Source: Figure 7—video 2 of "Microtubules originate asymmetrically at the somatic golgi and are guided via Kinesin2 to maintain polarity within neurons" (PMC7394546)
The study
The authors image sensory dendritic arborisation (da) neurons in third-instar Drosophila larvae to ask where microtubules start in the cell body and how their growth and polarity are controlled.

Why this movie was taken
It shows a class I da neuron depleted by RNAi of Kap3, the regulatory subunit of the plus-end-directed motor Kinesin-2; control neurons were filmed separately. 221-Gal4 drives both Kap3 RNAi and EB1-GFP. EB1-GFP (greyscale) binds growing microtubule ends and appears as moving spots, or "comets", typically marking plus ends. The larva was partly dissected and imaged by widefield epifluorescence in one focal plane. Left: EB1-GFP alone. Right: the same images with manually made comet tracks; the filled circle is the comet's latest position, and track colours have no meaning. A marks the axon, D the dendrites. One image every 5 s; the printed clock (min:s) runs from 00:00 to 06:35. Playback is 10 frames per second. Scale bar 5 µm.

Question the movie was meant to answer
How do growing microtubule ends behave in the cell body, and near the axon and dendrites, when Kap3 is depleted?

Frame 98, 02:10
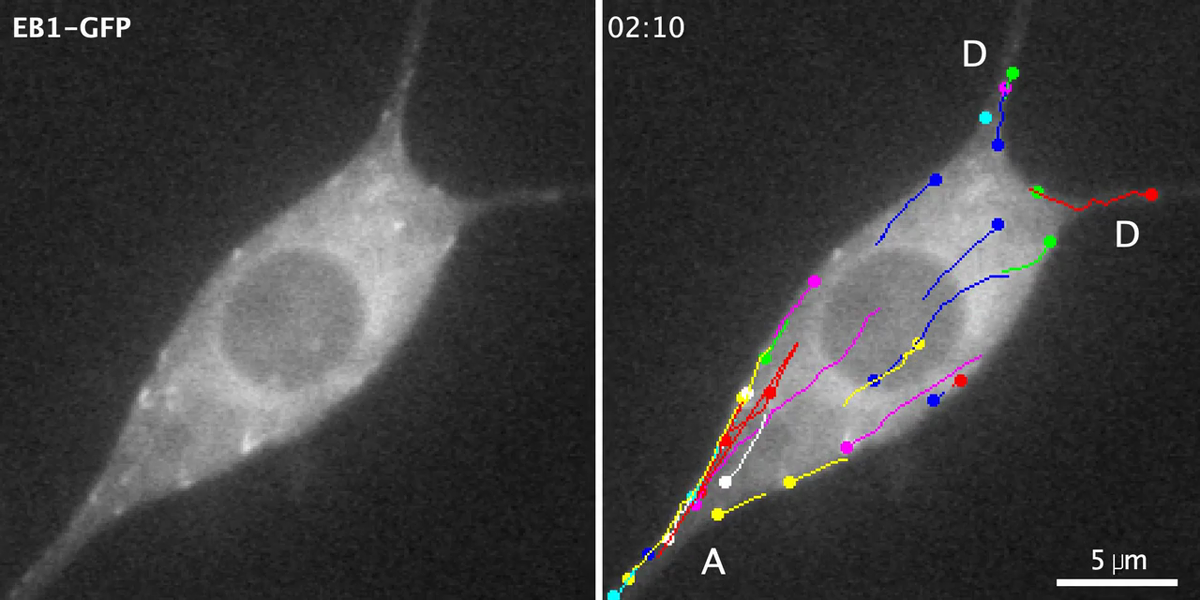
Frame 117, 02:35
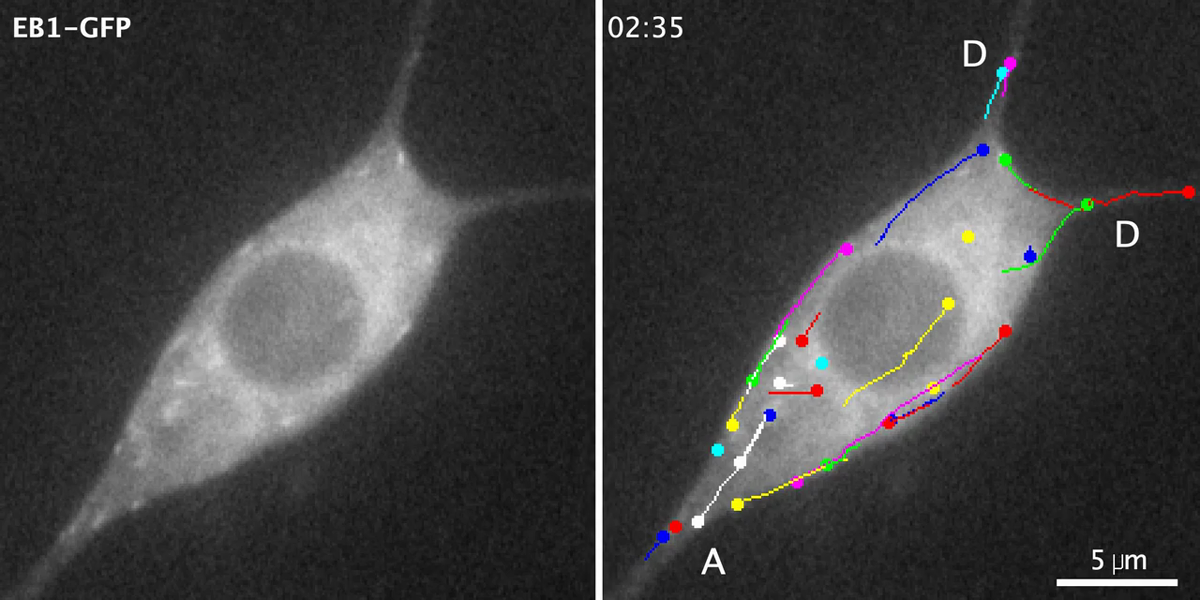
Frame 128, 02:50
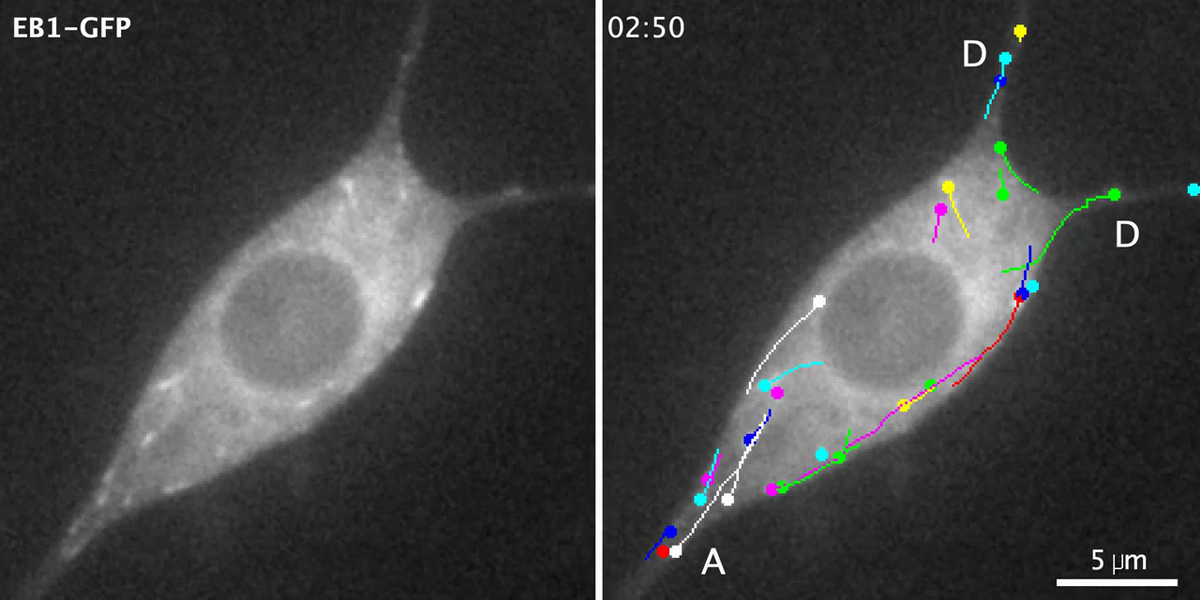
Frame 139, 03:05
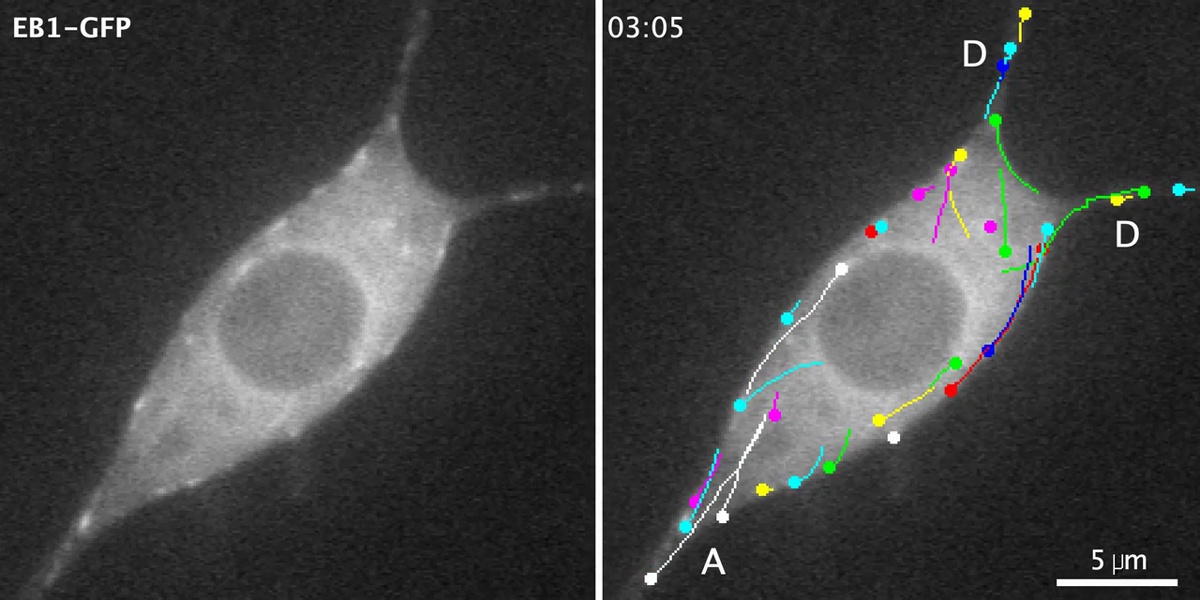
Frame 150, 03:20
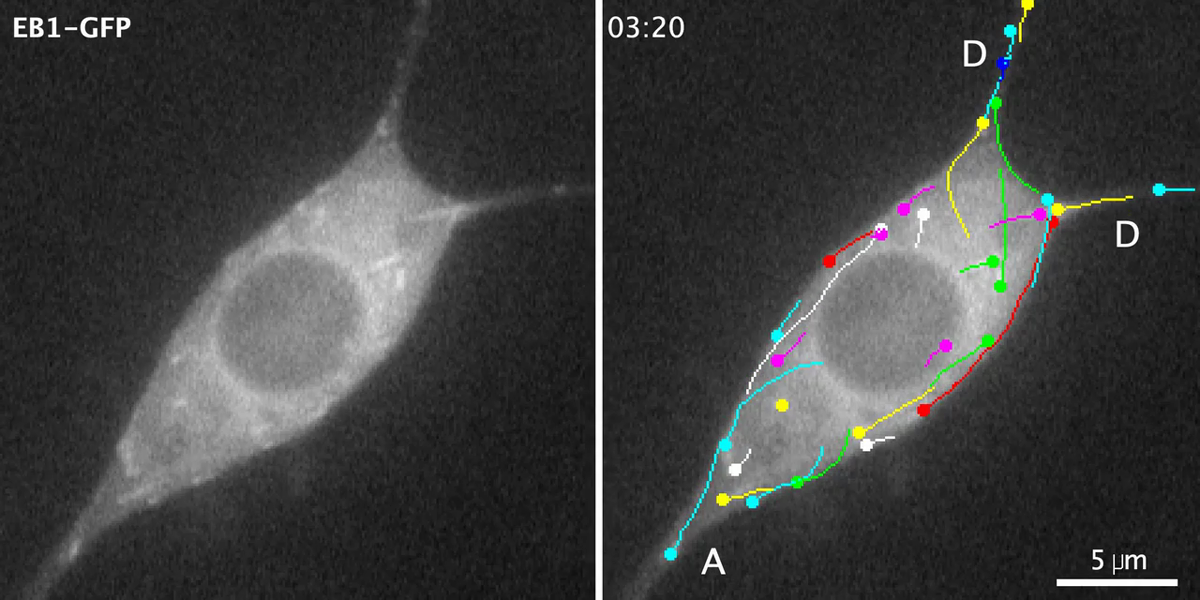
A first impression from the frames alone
One edge site repeatedly sends out growing ends in opposite directions. Frames: around 02:05, 03:30, 05:50-06:00 and 06:10-06:20, one end grows toward the axon and another toward the dendrites from nearly the same patch. The notes treated separating pairs as isolated and possibly chance, but recurrence at one place over four minutes is harder to explain that way. An axonward end also slows and disappears near the same patch around 05:15-05:25. Inference: this may be a fixed nucleation site (for example a Golgi outpost or cortical site), or a cluster of stable antiparallel microtubules whose ends are repeatedly rescued there. A site producing both polarities would feed the mixed soma array directly, without any guidance failure. Caveats: dense edge traffic makes coincidences likely, and the sites were estimated by eye from manual tracks.

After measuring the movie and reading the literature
Cell-edge spot launches microtubules, perhaps both ways
In one fly sensory neuron depleted of a Kinesin-2 subunit, growing microtubule ends repeatedly start from a stretch about 2 µm long at the edge of the cell body beside the nucleus, with five pairs heading in opposite directions, although only the dendrite-bound starts are clearly concentrated there.

Two tests that the full claim needs came out weak or negative. Ends heading opposite ways are not shown to start together more often than chance (5 pairs against about 2.5 expected, p=0.05–0.067). And the axon-ward starts, taken alone, are not concentrated at the patch (p=0.36), whereas the dendrite-ward starts are (7 of 13 in 1.5 µm, p=0.011). The identity of the site could not be tested at all.

What is seen, in one cell, is still more than scattered traffic. Of 26 manual starts along this edge, 13 lie in a 2 µm stretch (null 8.2, p=0.003). In the untracked EB1 panel, five V shapes, picked by eye, meet within 1.7 µm between 123 and 366 s, and at 340–345 s one blob becomes two separating spots. All four episodes named by the first reader are there. Divergence exceeds convergence 4- to 11-fold depending on scoring, and the peak is the highest on the cell perimeter, though only about twice its scatter and not formally tested. Many ends leave toward the dendrites while few arrive from the axon side. Axon-ward ends also start there, but also begin along the rest of the edge and pass through.

So the safest statement is a local source of dendrite-ward ends, probably launching axon-ward ends too. A Golgi stack is a plausible identity: in the source paper one in an analogous place emits comets one after another. No marker exists here, and the mean image shows nothing distinctive. Regrowth of stable, oppositely directed microtubules fits nearly as well; an axon-ward end stalls at the patch just before the 340 s split. Ends rising into focus beside the nucleus remain possible, since 7 of 18 starts have signal just behind them.

Of three other movies analysed, the control has a weaker, mostly axon-ward source beside its nucleus, Klp64D RNAi has none as clear, and the Golgi movie was uninformative. Nothing here shows that losing Kinesin-2 creates the site.

The nearest paper is the source itself. It reports repeated emission from single Golgi stacks but in similar, axon-biased directions; Fig 7 plots entry and turning, not start sites. Cortical foci emitting in many directions are known in the fly oocyte. What is left as new is one Kap3-depleted cell with 8 dendrite-ward and 7 axon-ward starts from one edge stretch, an ordinary kind of finding until repeated with a Golgi marker.

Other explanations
1. Rescue or regrowth of stable antiparallel microtubules ending at the patch (about 0.3). FOR: an axon-ward end stalls there shortly before the 340 s split; starts spread over about 2 µm; pairs are not demonstrably synchronous. AGAINST: needs opposite resident ends reused many times. Not excluded; EB1 alone cannot separate it from nucleation.

2. Focus or crowding at the pinch between nucleus and edge (about 0.15). FOR: single plane; site lies at the pinch; control source also beside the nucleus; 7 of 18 starts have signal behind. AGAINST: a blob divides in place; comets cross the site in focus.

3. Chance: a clustered dendrite-ward source overlaid on diffuse axon-ward starts, so that opposite pairs coincide (about 0.2). FOR: axon-ward starts not clustered; pair and lag tests marginal or negative. AGAINST: the common meeting point of five V's, though these were picked by eye.

4. Manual-tracking artefact (below 0.03): the V's are in the untracked panel. Drift and repeated frames were handled.

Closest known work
Nearest, PMC7394546 (opened; source paper): same neuron class, repeated emission from single Golgi stacks; differs in finding similar directions per stack and an axon bias, in neurons without Kap3 depletion.
PMC4943857 (opened in passages): Patronin/Shot foci at the fly oocyte cortex repeatedly emit EB1 ends in multiple directions; different cell, identified foci.
PMC3271965 (opened in passages): EB1 tracks in fly da neuron cell bodies do not originate at the centriole; proposes dispersed nucleation sites, possibly Golgi.
PMC3212562, PMC2989437, PMC11128279: search abstracts only.
Left as new: one Kap3-depleted cell in which starts toward axon and dendrite come from one edge stretch in about equal numbers.

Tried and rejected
Phase-correlation drift correction under-corrected and was replaced by gradient cross-correlation; the combined clustering survived. V and Λ event counts over the whole edge were similar (30 against 27 at the highest threshold), so only the positional profile separates them. Lag-shift test negative. Axon-ward-only clustering negative. Precursor check equivocal, leaning against. No Golgi-like body at the site in the mean image. A spatial significance test of the divergence peak, direction-specific clustering after the final drift correction, and a Golgi overlap test were not done. The p values are descriptive because windows were chosen after viewing.

